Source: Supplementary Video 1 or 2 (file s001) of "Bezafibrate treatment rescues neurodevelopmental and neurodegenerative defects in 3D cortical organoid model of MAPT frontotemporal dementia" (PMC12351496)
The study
The authors grow 3D cortical organoids from human iPSCs, either control or isogenic cells carrying the MAPT IVS10+16 mutation linked to frontotemporal dementia, and compare their development and function. They also test the drug bezafibrate on mutant organoids.

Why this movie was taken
It belongs to the recordings of spontaneous calcium activity in whole, live organoids at day 100. The text cites two videos for control and mutant organoids; this file is not labelled, so the genotype is uncertain (the file order suggests control). Cells are loaded with the dye Fluo-4 AM (grey, brighter when calcium rises). Widefield fluorescence, 20x objective, room temperature, single panel. Recordings were 5 min at 4 Hz; the video has 60 frames and no clock, so its time per frame is unknown. No scale bar; the text gives fields of about 260 x 260 µm. Icons above the image are software buttons.

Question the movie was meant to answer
Do cells in the organoid show spontaneous calcium changes, and if so in which cells, how often, and how coordinated are they?

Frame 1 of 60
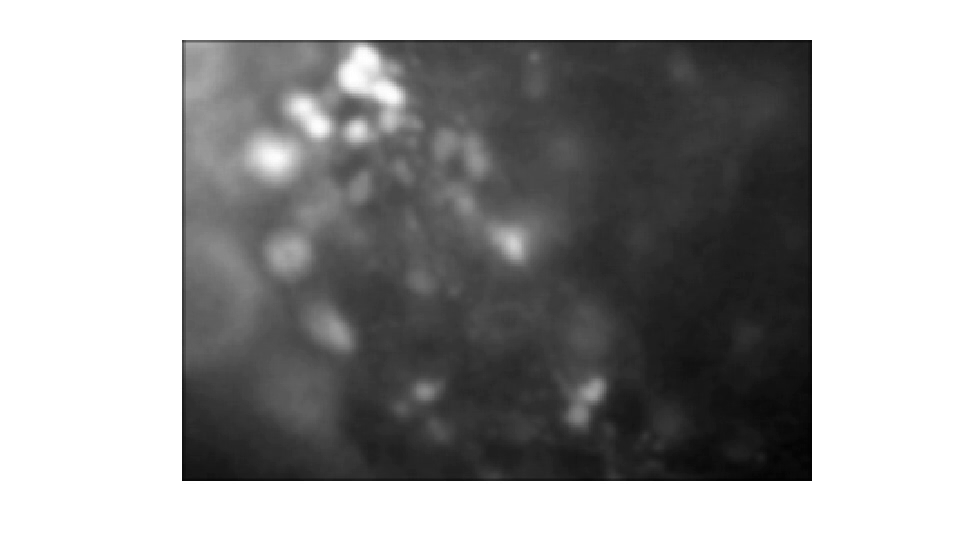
This is living human cortical tissue grown from iPSCs: a day-100 organoid, an age at which such cultures usually hold maturing neurons alongside progenitors and early glia. Cellular esterases trap Fluo-4 inside the cells, where it brightens as it binds free calcium. When a neuron fires, voltage-gated channels, and NMDA receptors if synapses are active, let calcium in; pumps and exchangers then clear it over about a second or more. Progenitors and astrocytes produce slower waves, largely by release from the endoplasmic reticulum. The recording asks which cells do this unprompted, and whether neighbours do it together. The MAPT IVS10+16 mutation increases exon 10 inclusion and so 4R tau, which could alter this activity, but this organoid's genotype is not stated.

At the start, a tight group of rounded cell bodies carries the strongest Fluo-4 signal, while adjacent rounded and elongated somata are much dimmer and a few scattered cells, including a close pair, stand out from dark tissue. Fine strands between some somata are probably neurites. Fluo-4 is not ratiometric, so the brightest cells may be active, heavily loaded, or damaged with sustained high calcium; haze from deeper cells adds to the baseline. Only changes over time will show which cells are signalling.

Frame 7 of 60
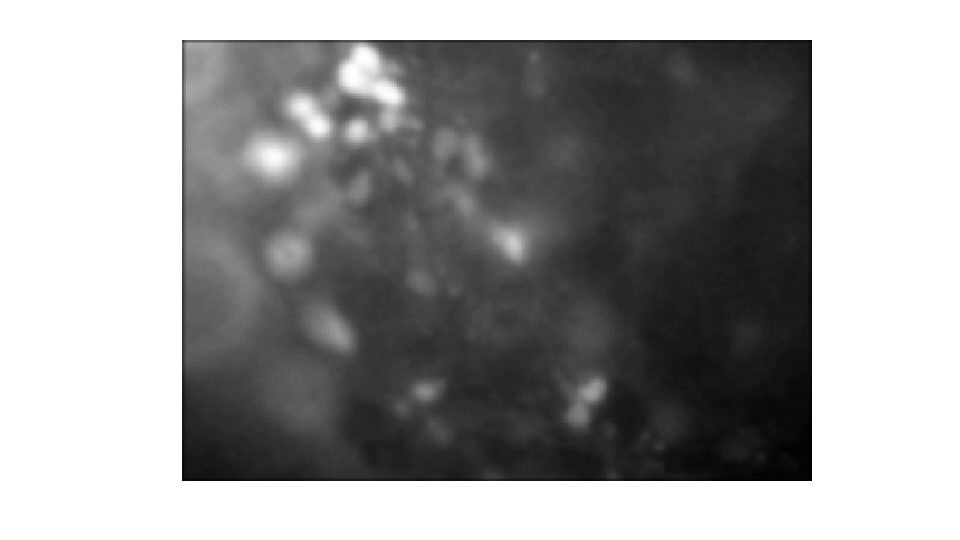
The tissue is quiet over this stretch: no soma shows a calcium rise and decay, and no group of neighbours brightens together. The whole field dims together by about 4% of displayed brightness, cells and haze alike, which points to bleaching or dye loss, not to one cell's calcium falling. Apart from that shared fade, the tight cluster and the nearby large rounded cell keep their strong signal, so their brightness is not the peak of a transient caught decaying. Heavy dye loading or sustained high calcium now seems more likely, although the brightest cores sit near the display ceiling and could hide further rises. In brain slices Fluo-4 AM loads glia preferentially (PMC11727817), so some of these cells could be glia.

The dimmer somata, the elongated cell and the scattered pair also stay at baseline, with pumps and exchangers presumably balancing calcium entry and leak. How much this silence means depends on the unknown timing: these six steps would span only 1.5 s at the original 4 Hz, too short to judge sparse firing or slow glial waves, but about 30 s if the 60 frames sample the whole recording.

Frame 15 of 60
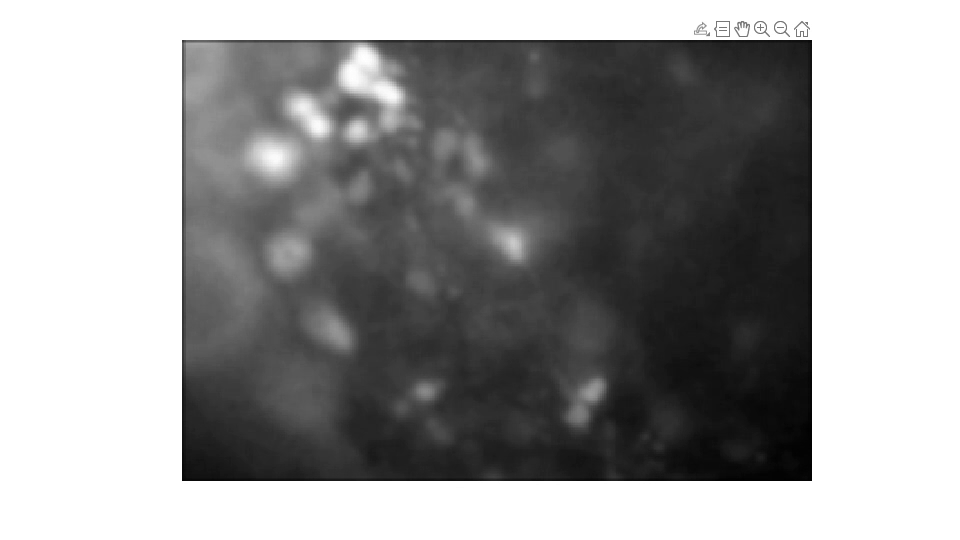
One cell now produces the first clear spontaneous calcium transient: a faint soma in the dark tissue beyond the close pair brightens by about a quarter over frames 8 and 9, then loses roughly two thirds of that rise by frame 15. A fast rise with a slower fall is what calcium entry or release followed by pump and exchanger clearance should give. Because the cell is so dim, the event is easy to overlook beside the heavily loaded cluster.

Its neighbours do not join: the close pair, the elongated cell, the dim somata and the bright cluster show only the shared slow fade. A network burst would be expected to lift many somata and the neurite haze together, and nothing like that appears. The cell type stays open because the timing is unknown. At 4 Hz the rise takes under 0.5 s and the half-decay about 1.4 s, which fits neuronal firing; if the frames sample 5 min, these become about 10 s and nearly 30 s, closer to an astrocyte or progenitor event. In rat cortex, spontaneous astrocyte spikes average about 25 s wide (PMC387267).

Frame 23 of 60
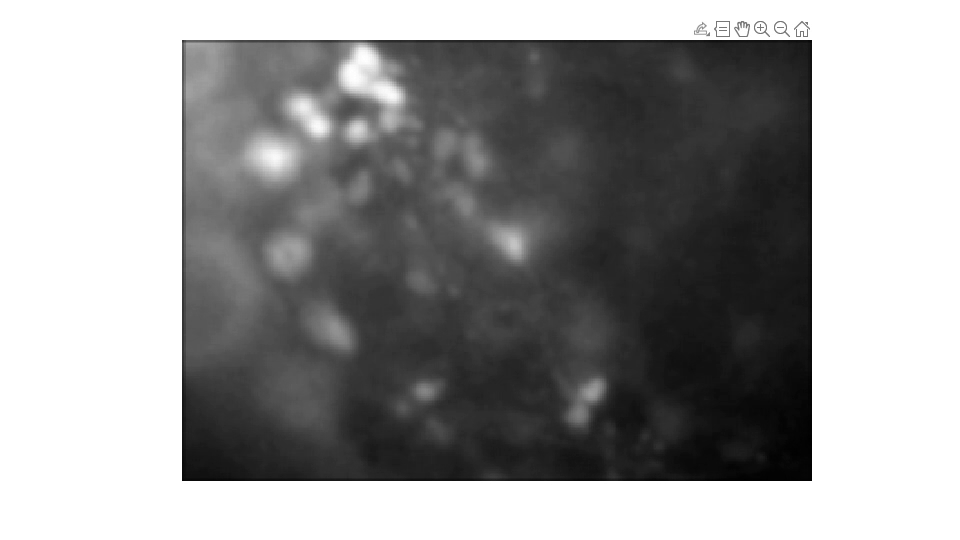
The faint cell beyond the pair finishes clearing its calcium, settling back toward its fading baseline by about frame 20, so its whole event lasted roughly a dozen frames. No other cell starts a clear transient here: the bright cluster, the dim somata beneath it, the elongated cell and the scattered pair change only with the slow field-wide fade. The broad haze beside the large rounded cells follows that fade too, giving no sign of a wave in deeper cells.

With 22 steps gone, about 5.5 s at 4 Hz or nearly 2 min if the frames span the recording, one event in one cell means activity is sparse in this field. On the longer scale brief neuronal transients could fall between frames; on the shorter scale infrequently firing cells may simply not have fired yet. The somata also keep their shape and most of their dye, so there is no sign of cells bursting, but this does not exclude chronic calcium stress in the brightest ones.

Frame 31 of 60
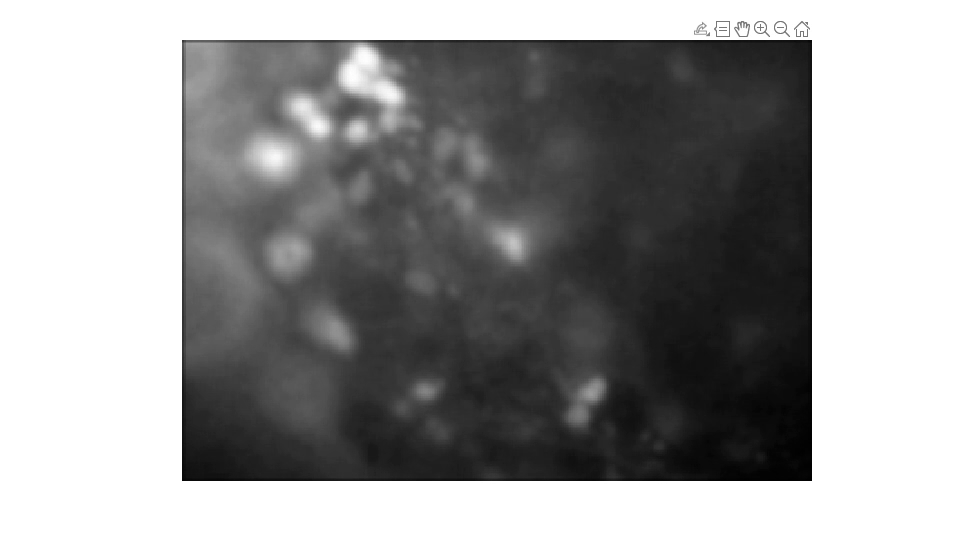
A second site becomes active near the midpoint: a dim, blurred structure between the dimmer paired somata and the bright soma beyond them brightens by about a tenth at frames 29 and 30 and is already falling at 31. Its change is diffuse and reaches sideways toward the paired somata, so it is probably an out-of-focus cell with a process, or a patch of neurites. The somata themselves show no matching transient, so calcium is rising in that structure and not in the group as a whole.

The bright cluster, the elongated cell and the scattered pair show only the shared fade, and the faint cell beyond the pair does not fire again. The rise takes about two frames and the signal halves in about two more: roughly 0.5 s each at 4 Hz, which suits a neuronal response, or about 10 s each if the frames span the recording, which would suit glia or progenitors. Room temperature should slow pumps and exchangers and lengthen such decays. Out-of-focus fluorescence in this thick tissue dilutes a deep cell's change, so the true calcium rise may be larger than it looks.

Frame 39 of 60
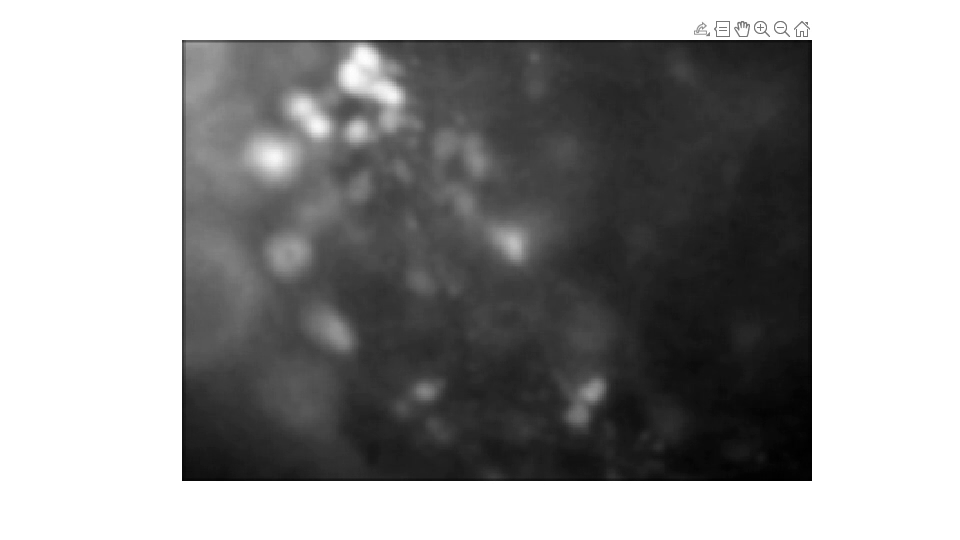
Three sites now raise their calcium almost together. The deep structure between the paired somata and the bright soma returns to baseline by about frame 36, then fires again at 38. The elongated cell, after a weak start near 35, steps up at 38; and a small spot beside one of the dim somata, perhaps a small or deep cell, brightens by about a tenth at 39. Their responses are separate in space, with tissue between them that does not brighten, so a field-wide flicker does not explain them.

This is the first hint of coordination. Shared synaptic input or a signal passing through glia could link the sites, but with so few events a chance overlap remains possible, and the deep structure's earlier event had no partners. The bright cluster, the faint cell beyond the pair and the scattered pair take no part. The field has by now lost about a tenth of its displayed brightness, as bleaching or dye loss would produce; this could occur over about 9.5 s of strong light or over 3 min, so it does not settle the timescale.

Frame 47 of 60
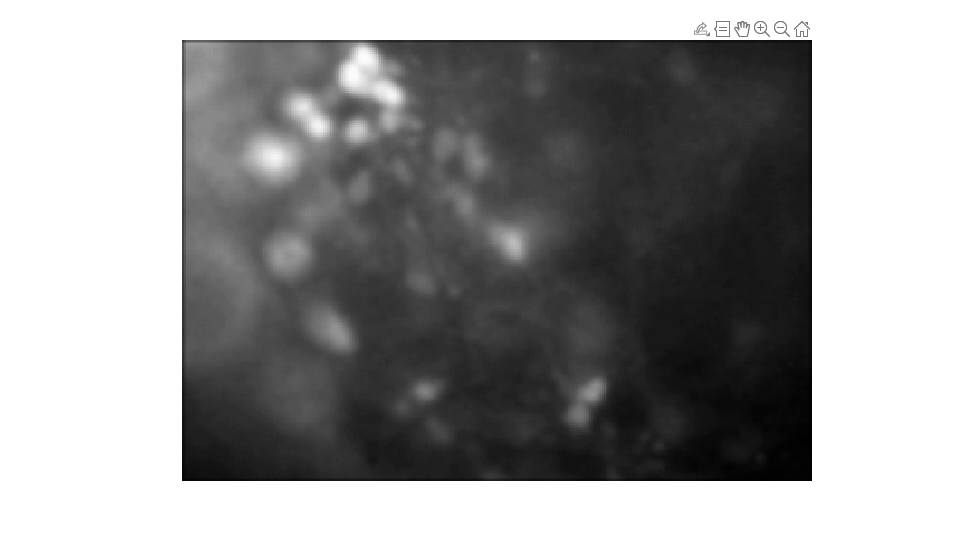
The three recently active sites now part ways. The small spot beside the dim soma peaks at frame 40 and clears by about 45, and the deep structure drops sharply by 41. The elongated cell keeps rising to about frame 42, only some 5% above its earlier level, and stays raised through 47. A brief transient in some cells and a lasting plateau in another suggest different sources or clearance: perhaps action-potential calcium entry for the brief ones, and slower store release or prolonged entry in the elongated cell. That cell could be a glial cell or progenitor, but its shape alone does not identify it, and a slight change in its own shape or depth could add to so small a rise.

The bright cluster, the scattered pair and the round cell below the bright ones continue to fade with the field, without a transient. The round cell's dim centre varies no more than flicker, so it gives no evidence of calcium entering there. The small spot's signal halves in about two frames, or 0.5 s at 4 Hz and 10 s if the frames span the recording.

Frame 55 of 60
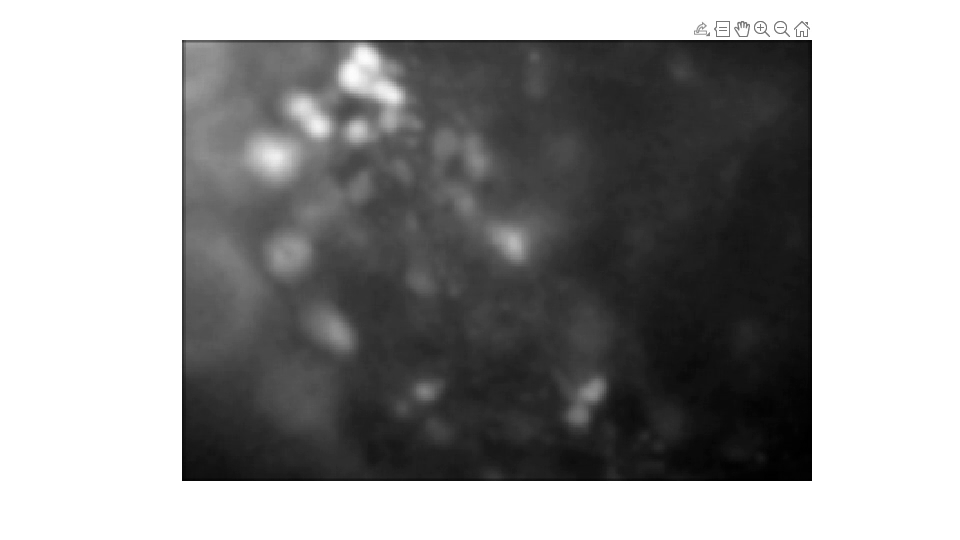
The deep structure between the paired somata and the bright soma fires for a third time at frame 55, so one site is repeatedly active, about 9 and then 17 frames apart. Neither the elongated cell nor the small spot starts a new rise with it, which weakens the case that these sites are tightly coupled. The elongated cell's signal stays slightly raised and drifts down with the field, as if its calcium or the dye reporting it is returning slowly.

Around frames 48 to 50 the large rounded cell and the round cell below it dim by a few percent and then partly recover. The field shifts very slightly at the same moment, so this is best read as movement, not as a shared fall in calcium. The faint cell beyond the pair and the scattered pair remain without events. The repeated site gives intervals of about 2 and 4 s at 4 Hz, plausible for sporadic neuronal firing, or about 45 and 85 s if the frames span the recording, plausible for slow glial or progenitor events. It does not show that synapses are absent or present, because connected neurons can stay silent between bursts.

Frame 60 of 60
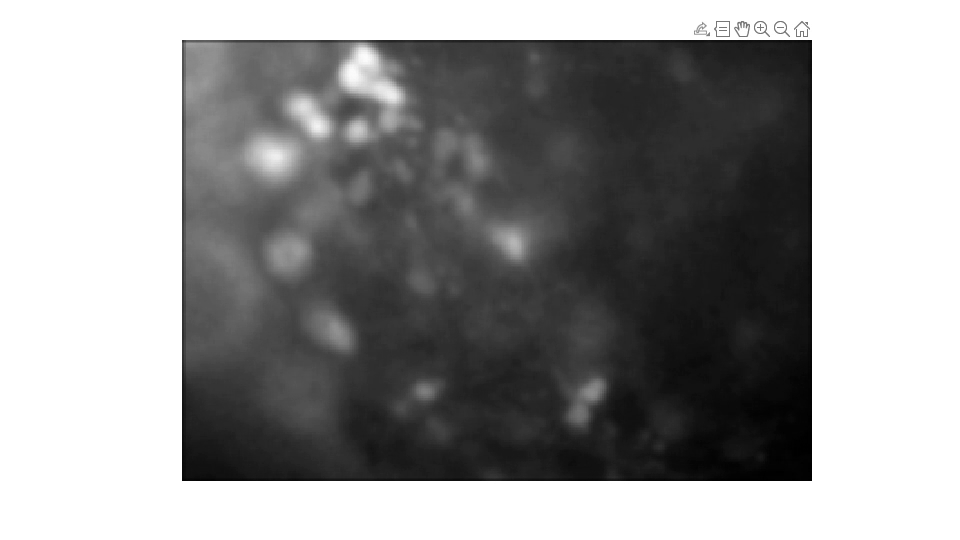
The deep structure holds its third calcium rise through frame 58 and is falling by 59 and 60, while the other cells end without a new event. The elongated cell's rise is nearly lost in the fade, and the bright cluster, the dim somata, the round cell and the scattered pair only dim with the field, which has lost about 15% of its displayed brightness since the start.

So the tissue does show spontaneous calcium activity, but it is sparse and weak: a faint cell beyond the pair fired once, the deep structure three times, the small spot once, and the elongated cell made one slow rise. Three of these sites rose within about two frames of each other once, but the deep structure's first and third events were solitary, so coordination is only suggested. Rates cannot be given in seconds, because 59 steps could be about 15 s or nearly 5 min. The bright cells are best treated as heavily loaded or chronically high in calcium, not as the active neurons. With genotype unknown, this field says nothing firm about the effect of the tau mutation.

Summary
In a day-100 cortical organoid, neurons should take in calcium through voltage-gated channels and NMDA receptors when they fire, while progenitors and astrocytes release it more slowly from the endoplasmic reticulum. Pumps and exchangers then restore the resting level. Fluo-4 reports these changes, but its absolute brightness also depends on dye loading.

Most cells here keep steady calcium, but four dim or moderately bright sites are active. A faint cell beyond the scattered pair brightens by about a quarter at frames 8 to 9 and recovers by about 20. A blurred, deep structure between the paired dim somata and the bright soma fires at 29, 38 and 55. A small spot beside a dim soma fires at 39 and clears by 45. The elongated cell rises by about 5% between 35 and 42 and comes down slowly. The bright cluster shows no transient, and the whole field loses about 15% of its displayed brightness, probably through bleaching or dye loss.

The 59 steps cover about 15 s at 4 Hz, or nearly 5 min if they span the recording. Cell types and genotype remain unknown.

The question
Yes, some cells show spontaneous calcium changes, though few do and the changes are small. The active cells are not the brightest ones. Three sites produce five brief events and the elongated cell one slow rise; only the deep structure repeats, 9 and 17 frames apart. No rate per minute can be given without the frame interval.

Coordination is uncertain. The deep structure, small spot and elongated cell rise within about two frames of each other near frame 38, but random timing of so few events gives a three-site overlap this close about 6% of the time, and the deep structure's other two events have no partners. The companion recording in the same paper shows many more active sites, about 40 against 4 by the same measure, so this field is quiet by comparison. Neither file states its genotype, and two fields cannot establish an effect of the mutation. Smaller or saturated responses could still be missed here.

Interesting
First, three separate sites rise together near frame 38. They may share synaptic input or a glial signal, or coincide by chance; my confidence in the events is good, in the link low. The full 4 Hz traces, then tetrodotoxin and glutamate-receptor blockers, would test it.

Second, the brief events halve in about 2 to 5 frames, whereas the elongated cell makes a long plateau. At 4 Hz the brief ones fit neurons; at about 5 s per frame they fit glia, whose spontaneous spikes average about 25 s wide in rat cortex (PMC387267). The true frame interval, and staining the same cells for MAP2, GFAP and SOX2, would decide.

Third, the brightest cells are clustered and inactive. They may share heavy dye uptake, including the glial preference of Fluo-4 AM in slices (PMC11727817), or chronically high calcium from stress. I am confident of the pattern, not the cause. Ratiometric Fura-2 imaging, with propidium iodide and later caspase-3 staining of the same cells, could separate these.

